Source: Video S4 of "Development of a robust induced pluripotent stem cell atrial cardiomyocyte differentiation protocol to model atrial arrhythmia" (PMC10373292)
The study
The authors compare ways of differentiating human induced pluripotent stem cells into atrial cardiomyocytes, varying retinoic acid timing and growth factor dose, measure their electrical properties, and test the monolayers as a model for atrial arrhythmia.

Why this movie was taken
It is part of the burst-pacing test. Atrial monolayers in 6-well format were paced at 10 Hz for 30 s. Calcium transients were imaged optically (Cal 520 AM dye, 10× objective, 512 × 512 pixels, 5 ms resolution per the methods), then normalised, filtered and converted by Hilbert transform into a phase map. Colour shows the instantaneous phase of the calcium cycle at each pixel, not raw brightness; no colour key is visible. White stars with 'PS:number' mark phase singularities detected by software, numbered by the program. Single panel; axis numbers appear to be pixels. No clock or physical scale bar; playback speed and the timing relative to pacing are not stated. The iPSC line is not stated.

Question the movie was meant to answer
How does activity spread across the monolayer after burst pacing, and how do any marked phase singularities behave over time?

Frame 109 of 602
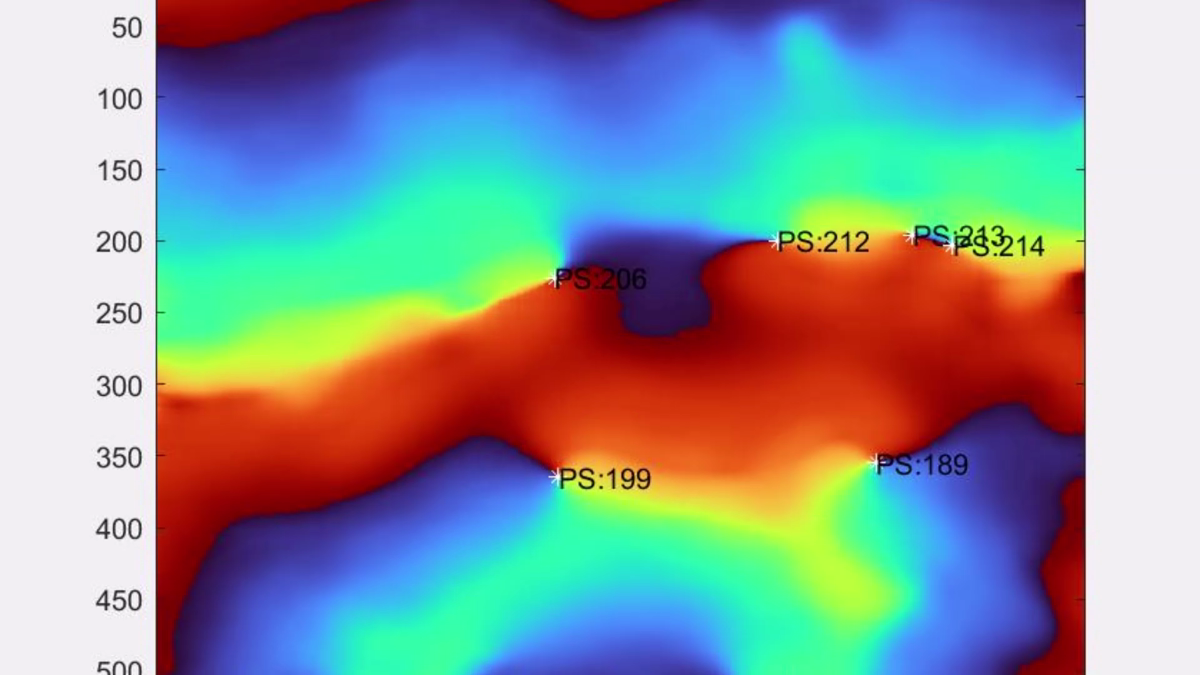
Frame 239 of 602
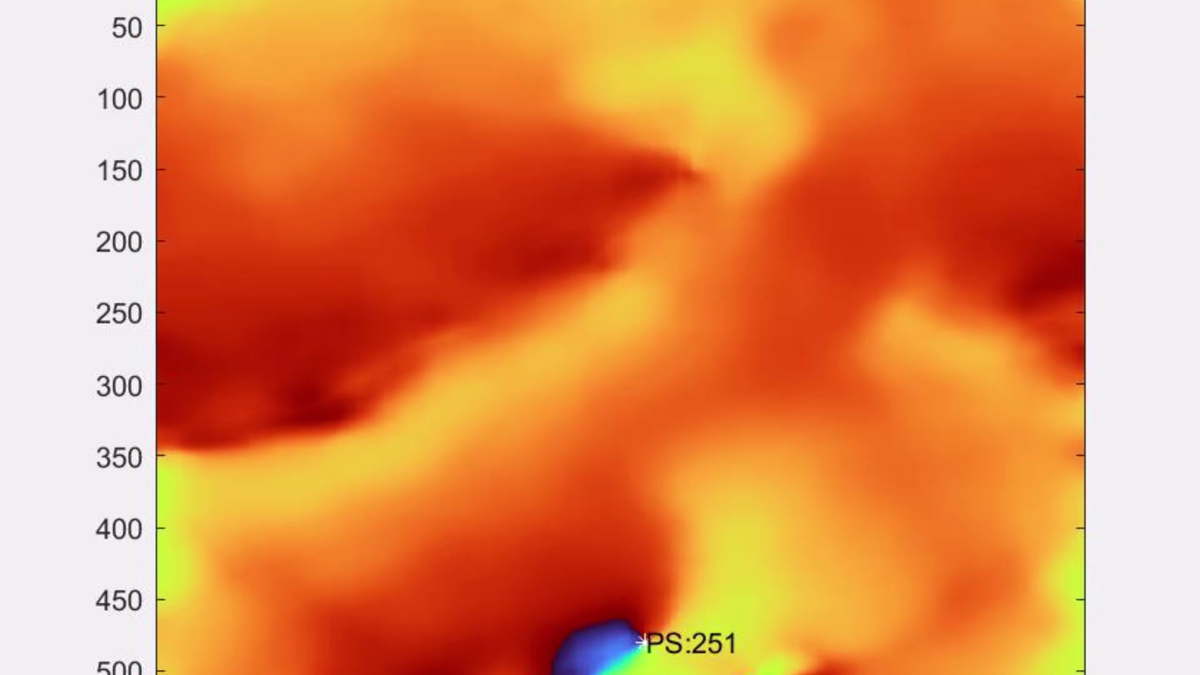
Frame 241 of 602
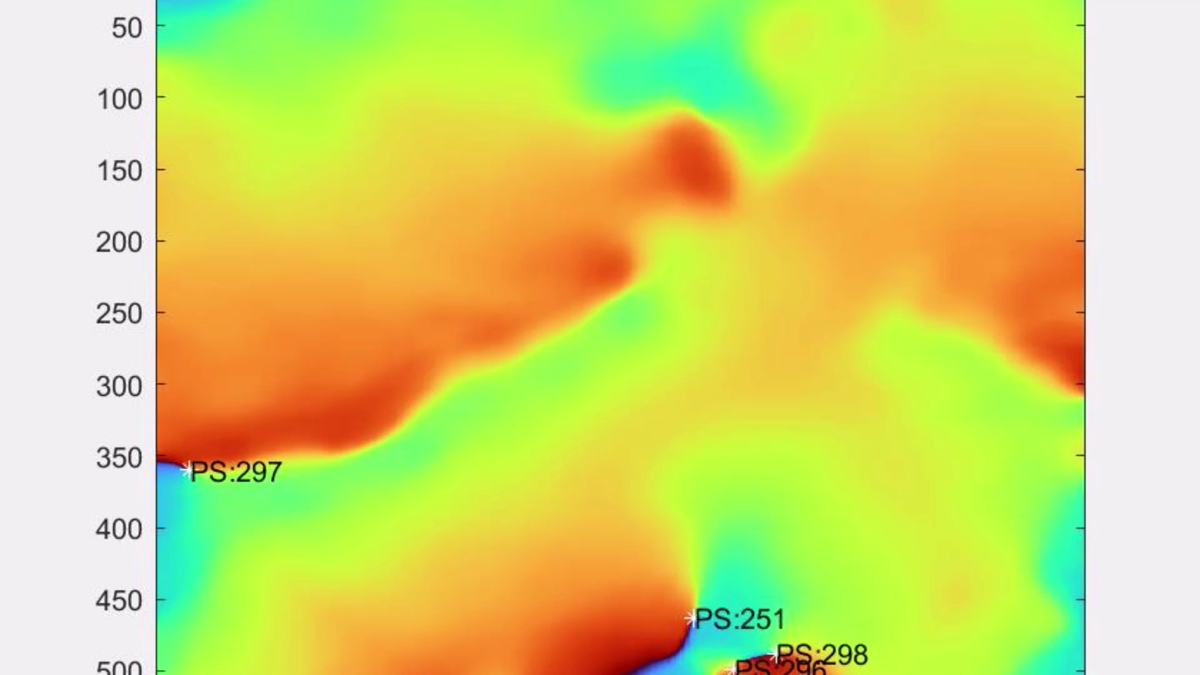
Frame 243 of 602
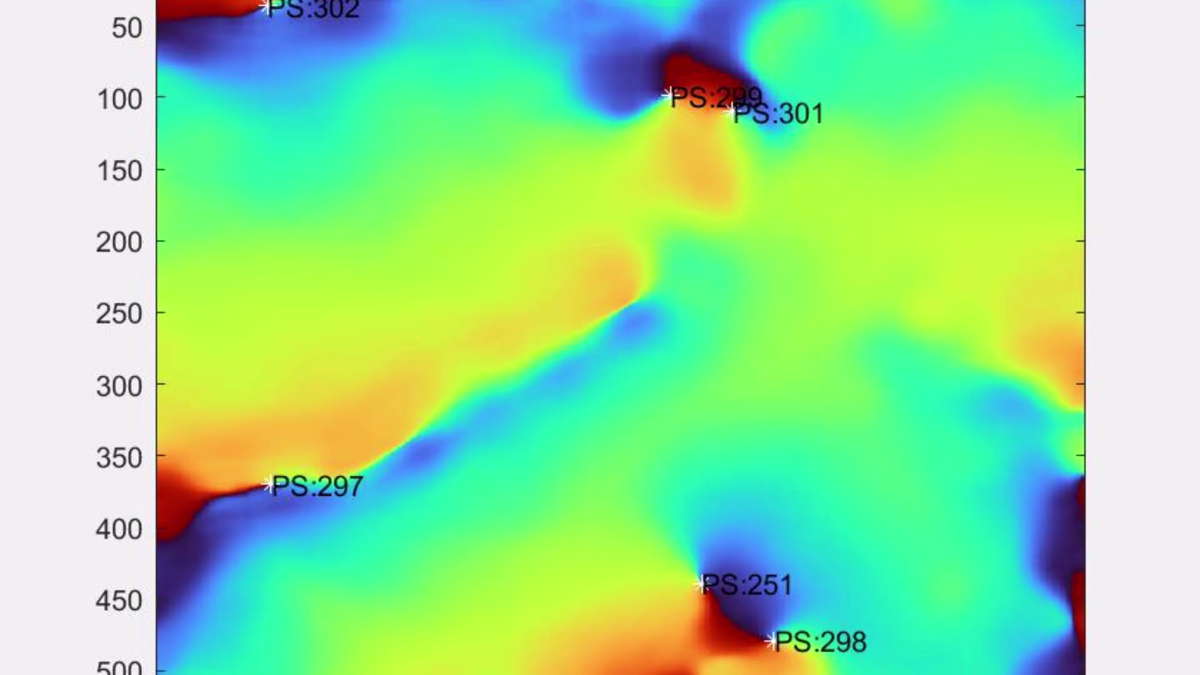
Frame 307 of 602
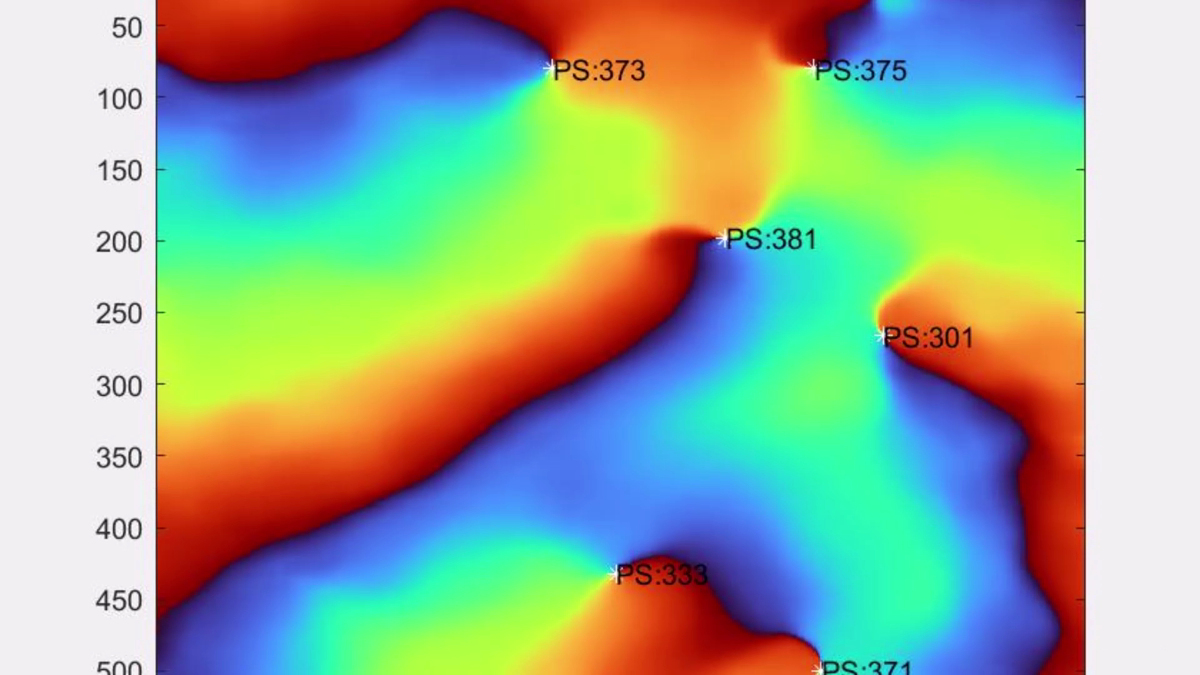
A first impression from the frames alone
Tip traffic implies the central tissue drops about one beat in six that the flanks fire. In a valid phase map, each tip passing between two sites shifts the phase difference between them by one full cycle. Counterclockwise tips repeatedly move down between left flank and centre, and clockwise tips between centre and right flank, while the overall pattern recurs (compare frames 109 and 172). By the rotation sense seen here, the centre must complete about one cycle fewer than the flanks per pair. At about one pair per six cycles, this resembles periodic conduction failure (Wenckebach-like block) at the patch around the gap, with each failed beat leaving two free ends that become the next pair. It would unite gap, tip births and drift in one mechanism. The deficit is inferred, not counted.

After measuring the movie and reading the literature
Central heart tissue beats slower than its flanks
In one lab-grown sheet of human atrial cells, a central column beat about 28 times for every 33 beats on either side, in step with pairs of re-entry wave tips drifting down its edges; why it is slower was not tested.

Three tests that would decide the cause could not be run: refractory mapping, voltage recording, and slow pacing across the column. What follows is firm on the beat counts and tentative on mechanism, and covers one monolayer.

The first reader inferred, without counting, that the centre misses about one beat in six. The count bears this out. Video S4 gives 66 cycles in both flanks and 56.6 to 60.6 in the centre. Video S2, the same sheet before phase conversion and overlapping in time, gives a median of 33 upstrokes at 478 flank sites and 28 at 264 central sites. The deficit is stepped, from 1 in 12 on the left of the column to 1 in 7 on the right. A different sheet with stationary rotors beats at one rate throughout.

Tips move one way. Of 18 long-track crossings at mid-height, 17 go down, with opposite signs on the two sides. Waves run down the flanks and, in 63% of 7,124 central measurements, back up the centre, against 24% down. That is figure-of-eight re-entry whose tips drift, stretching the central cycle until a beat is lost. Drift speed and wave spacing predict 6.3 to 8.4 lost cycles where about 9 were seen, so drift accounts for most of it but falls short on the right.

The proposed cause, growing delay and then failure at the gap, is only partly borne out. Early on, three phase slips across the gap each come before a pair birth, two at the gap and one tracked about 50 pixels below. Intervals below it also shorten before a long one, as that mechanism predicts, although choosing long intervals favours this shape. Against it, entry just below the gap is more often upward (51%) than downward (21%) in that period, and becomes even later. Very long central intervals are rare: 0.5% of 7,228 exceed 15 frames. Later, 15 of 32 tip tracks start above the gap and 9 at it. The gap is one birth site among several.

Slower-recovering central tissue remains open. Calcium transient width matched for interval is the same in both regions, but this is a weak test. Tip traffic and cycle slip are also tied by geometry, so their agreement does not show which causes which.

The paper notes migrating singularities and shows four frames in Fig. 5C; I found no regional rates there. Rate domains and wavebreak at heterogeneities are known. This is a measured new example of a known kind.

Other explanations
1. Wenckebach-like failure across the gap as the single mechanism, about 17%. For: three gap slips (half-cycle points S4 frames 5, 58, 95) precede pair births near frames 17, 69-73 and 107; two lie at the gap (y 177-188), one is tracked 45-55 px below it. Around 73 long intervals (at least 12 frames) just below the gap, intervals shorten 10.6, 10.4, 10.2 and then jump to 13.5, a Wenckebach-like shape, though picking maxima favours it. Against: upward entry is commonest below the gap; of 7,228 central intervals only 0.5% exceed 15 frames and 0.1% exceed 16.5, where two flank periods are 18 (a Wenckebach pause can be shorter). After S4 frame 126, of 32 long-track starts 9 are at the gap and 15 above it, and in S2 the gap offset levels off at 4.0-4.4. S4 offsets at three columns disagree after that, so later gap slips are not settled.

2. Slower-recovering central tissue with block at its border, about 18%, possibly combined with the best explanation. For: column edges stay put; raw transient half-width is longer in the centre (5.3 vs 4.8 frames). Against: 4.8 in both when matched for next interval, a weak test in calcium data.

3. Separate slow source, about 4%. For: upward central waves. Against: flank waves curl in.

4. Processing artefact, under 1%: S2 counts agree.

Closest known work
Nearest opened: PMC4935945 (passages). It states as known that driving heterogeneous tissue faster than its refractory period causes wavebreaks that become vortices, and simulates a rotor meeting slow tissue with 1:2 Wenckebach block and a regional period split. Same: slow region, wavebreak, vortices. Differs: simulation; spreading 1:2 block; no balance of tip traffic against lost cycles in the passages read.
PMC4850202 (passages): review of rotors, fibrillatory conduction and frequency gradients; same general kind.
PMC3465829 (passages): dominant-frequency mapping in atrial fibrillation; same measure.
Search openings only, not opened: PMC12672457, PMC13686894, PMC5681702.
Left as new: a measured regional beat deficit with one-way tip lanes in one human iPSC-derived atrial monolayer.

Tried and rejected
Time-reversal aliasing: rejected by transient skew. Phase-map artefact: rejected by S2 upstroke counts. 'The gap never conducts downward': rejected by my own wider count (21% then 42% downward just below it). 'The gap is silent after S2 frame 190': narrowed, since 9 of 32 later track starts are there. Longer central transient: gone after interval matching. One left reference site in a check slipped about 2 cycles (64.1) and was replaced by regional medians. Conversion to Hz not attempted.

